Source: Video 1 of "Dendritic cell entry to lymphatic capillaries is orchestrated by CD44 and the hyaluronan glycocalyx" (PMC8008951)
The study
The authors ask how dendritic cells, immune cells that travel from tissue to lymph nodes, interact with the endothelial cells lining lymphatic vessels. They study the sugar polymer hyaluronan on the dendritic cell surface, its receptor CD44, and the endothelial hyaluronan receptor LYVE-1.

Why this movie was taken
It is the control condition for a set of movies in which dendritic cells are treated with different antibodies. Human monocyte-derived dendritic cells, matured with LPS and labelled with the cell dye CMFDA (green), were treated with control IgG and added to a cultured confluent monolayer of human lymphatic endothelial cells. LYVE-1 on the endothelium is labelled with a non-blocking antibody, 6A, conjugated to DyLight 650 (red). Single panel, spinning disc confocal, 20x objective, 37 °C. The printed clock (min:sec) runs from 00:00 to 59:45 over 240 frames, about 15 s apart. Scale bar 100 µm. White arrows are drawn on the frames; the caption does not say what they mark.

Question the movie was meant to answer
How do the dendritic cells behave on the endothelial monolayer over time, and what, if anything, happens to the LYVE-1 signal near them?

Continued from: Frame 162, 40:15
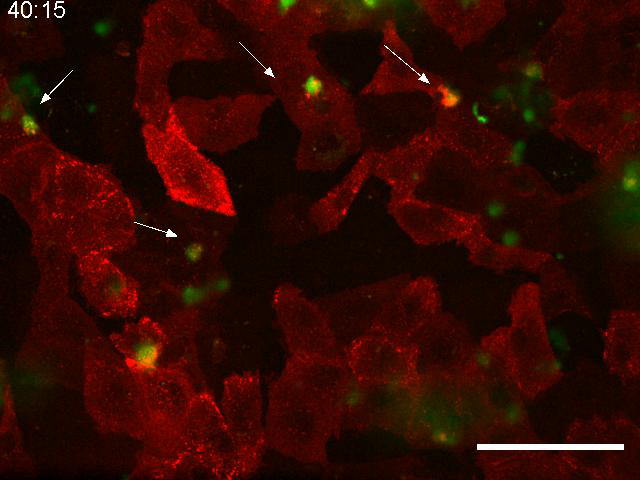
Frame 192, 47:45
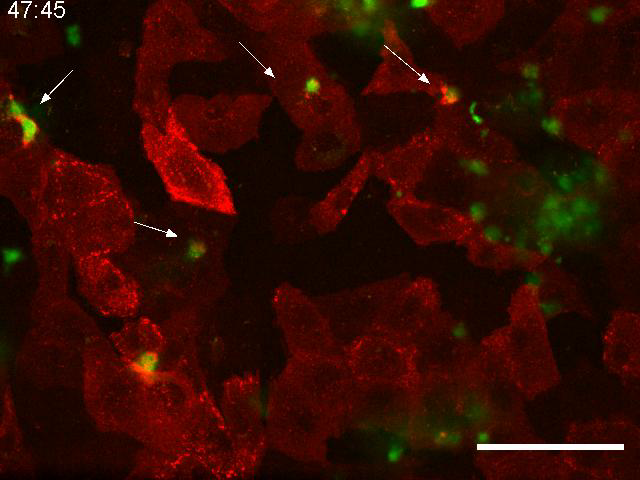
The dendritic cell near the leftmost arrow spreads, then contracts, and gathers LYVE-1 throughout. From about 41:00 its CMFDA brightens and it puts out lacy processes dotted with LYVE-1, like the upper cell's early veil. From about 44:45 these draw in to a pointed end and flank streaks, and label around it reaches about four times its 40:15 level. A hazy second CMFDA body beside it becomes joined to it by a LYVE-1-rich bridge; it may be a neighbour or a lobe of the same cell. Gain alongside spreading and contraction favours receptor recruitment over label merely brought down, although folded endothelial membrane remains possible.

On the small rounded endothelial cell, the wedge is redrawn into a crescent with strands beneath the CMFDA body, and the contact creeps about 7 µm toward the neighbouring cell with its label. The upper cell stays put with little LYVE-1 left on it and loose puncta beside it, so holding does not need a large patch.

Between 45:15 and 46:30 a large dendritic cell aggregate moves tens of micrometres inward, and two rounded cells at the LYVE-1-rich strip shift roughly 10–15 µm the same way without dragging receptor. Fluid movement or pushing probably drives this; the nearby junction cell keeps its place.

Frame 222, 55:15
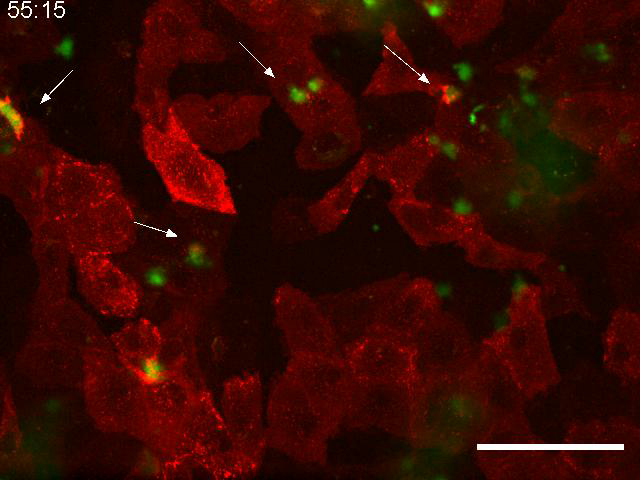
The labelled dendritic cell near the leftmost arrow is now crawling and takes its LYVE-1 label with it. Its body and pointed rear advance about 7–9 µm, mostly before 53:45, at 1–2 µm/min, its front passing the field's edge while the endothelial margin stays put. A fixed endothelial fold is therefore less likely: receptor is probably dragged through the endothelial membrane at a moving contact, or carried on the dendritic cell. Label rises by a further two thirds, and the two CMFDA bodies merge into one slim, curved shape with LYVE-1 along both flanks, so clustered LYVE-1 can still build up during movement. Whether this is one cell straightening or two in contact is unclear.

On the small rounded endothelial cell, the CMFDA body shrinks and shifts about 5 µm toward the neighbouring cell while dense label and strands move with it. The ragged cell's CMFDA signal moves to one side of its faint LYVE-1 label, although an overlapping newcomer could contribute.

The large aggregate retreats and blurs, and unlabelled cells along the LYVE-1-rich strip shift up to about 30 µm without trails, whereas the junction cell holds. A newcomer beside the upper cell has gathered no visible LYVE-1.

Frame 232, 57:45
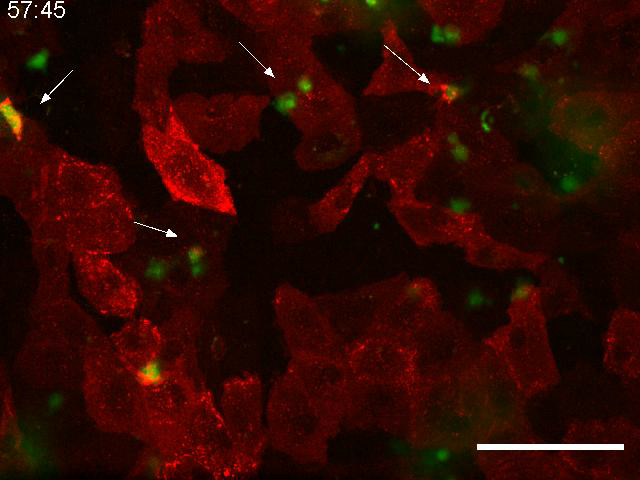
The dendritic cell near the leftmost arrow has stopped crawling without shedding its LYVE-1. Over these 2.5 minutes its pointed rear moves less than a micrometre, and its CMFDA body broadens into a wedge while label persists along its flanks and pointed end. It has probably paused and relaxed, so its clustered contact can accompany both movement and holding.

The ragged cell's area resolves by 56:30 into a faintly LYVE-1-labelled body beside a CMFDA-bright body without label. The sideways CMFDA shift I described earlier was therefore probably an adjoining newcomer, although two lobes of one cell remain possible. The junction cell keeps its hook, and the cell on the small rounded endothelial cell keeps its dense label.

Unlabelled cells again move farther. One beyond the leftmost arrow travels about 20 µm, mostly after 56:30, and two near the lower endothelial cells shift similarly in roughly that direction, leaving no trails. The newcomer by the upper arrow slides about 8 µm; drift or weakly attached crawling could explain these movements.

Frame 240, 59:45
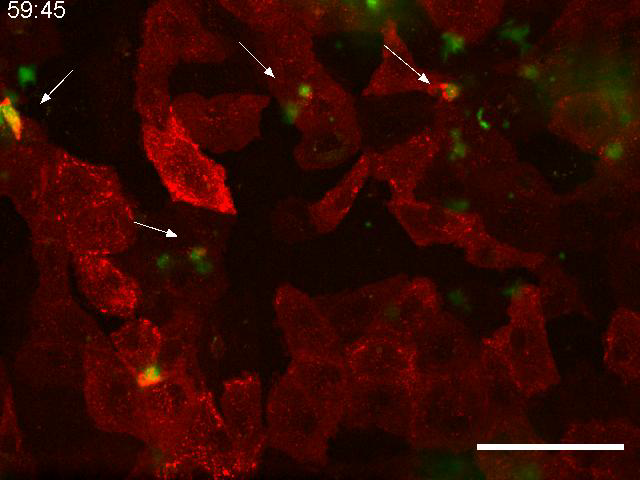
The cells that gathered LYVE-1 recently stay engaged to the end of the movie, while older contacts have lost most of theirs. Near the leftmost arrow, the labelled cell barely advances and is as richly labelled as at any time; CMFDA appears beyond the labelled flank, either its own front protruding or another cell arriving. The cell from the small rounded endothelial cell now sits mostly off it, toward the neighbouring cell, with its compact LYVE-1 patch, and the endothelial margin it left has few puncta. That fits receptor gathered from the endothelium and moved with the contact. The junction cell holds with most of its label. The ragged and upper cells also remain, but with only about a tenth of their highest label, and loose puncta lie beside the upper one.

Two unlabelled cells beside the blurred aggregate travel about 30–40 µm in nearly opposite directions, leaving no LYVE-1 trail. One stretches and re-forms protrusions at both ends as it goes, so active crawling is likely, perhaps helped by fluid.

LYVE-1 clustering thus accompanies many durable but reshaping contacts, without being required for every hold. A single plane shows no clear completed crossing, and the source of each cell's label remains uncertain.

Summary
Human dendritic cells contact lymphatic endothelium, and a minority (about one in ten CMFDA-labelled bodies) carry concentrated LYVE-1. In other work, LYVE-1 binds hyaluronan weakly unless clustered [PMC4825007], so gathering the receptor could strengthen adhesion.

At 00:00 some dendritic cells already coincided with dense label. By 04:45 label was drawn into tails, one trailing behind a cell crawling at about 2 µm/min, and at 12:00 it bordered the ragged cell's CMFDA core, resembling an endothelial cup without proving one. The junction cell stayed near its endothelial tip throughout, repeatedly extending and withdrawing LYVE-1-rich processes.

New clusters formed on the small rounded endothelial cell (more than tripling from 29:00 to 37:30) and near the leftmost arrow (from 39:15, still rising after 54:00). Both later moved roughly 7–13 µm with their label. Meanwhile the upper, ragged and one unarrowed early-labelled cell lost about nine tenths or more of theirs.

Unlabelled cells mostly shifted, drifted or faded from focus, even over LYVE-1-rich endothelium, though some stayed for minutes, and the number in view roughly halved. Away from contacts, the endothelium largely kept its cell-to-cell LYVE-1 pattern. Contraction and membrane flow probably reshape the contacts.

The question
The movie answers partly. Dendritic cell behaviour is clear: some stay within a few micrometres while remodelling, some crawl, and many move as if loosely attached. LYVE-1 becomes concentrated around or beneath certain cells, often at one pole (12:00, 21:30, 59:45). The best evidence for new accumulation is the sequence near the leftmost arrow, from 39:15 to 59:45, and the small rounded endothelial cell, from 29:00 to 37:30. In the study's two anti-CD44 movies, fewer dendritic cells are in view and almost none carries a LYVE-1 patch, which links clustering to CD44 and hyaluronan, though each is a single field. The label is probably endothelial receptor, but label carried by the dendritic cell is not excluded. Whether cells cross is not shown; that needs depth imaging.

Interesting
1. LYVE-1 abundance does not predict accumulation: an unlabelled dendritic cell left the most intensely labelled endothelial cell after 19:15, while others gathered label elsewhere. Dendritic cells may differ in hyaluronan coat or contact duration. Moderate confidence; drift confounds it. Test by imaging hyaluronan and CD44 on each cell before contact.

2. LYVE-1 label travels with crawling cells, concentrated at the trailing end (upper cell 00:00–04:45; leftmost arrow 47:45–53:45), which fits reports that dendritic cells attach to LYVE-1 by the uropod [PMC8393520]. Receptor may be dragged within endothelial membrane, or membrane transferred to the dendritic cell. Movement is fairly certain, the mechanism is not. Test with LYVE-1 fluorescently tagged only in endothelium, a membrane dye and z-stacks.

3. Clusters have a lifetime of tens of minutes. The upper cell's patch peaked near 12:00 and was nearly gone by 55:15, and from about 17:30 separate LYVE-1 puncta appeared on the endothelium behind it, over twice as dense as elsewhere on that endothelial cell. The endothelial background stayed within about 10%, so bleaching does not explain the loss. Dispersal back into the endothelial membrane or internalisation are likely, and shedding is possible. Loss is fairly certain, its route is not. Test with z-stacks, a pH-sensitive LYVE-1 tag and sheddase inhibitors.

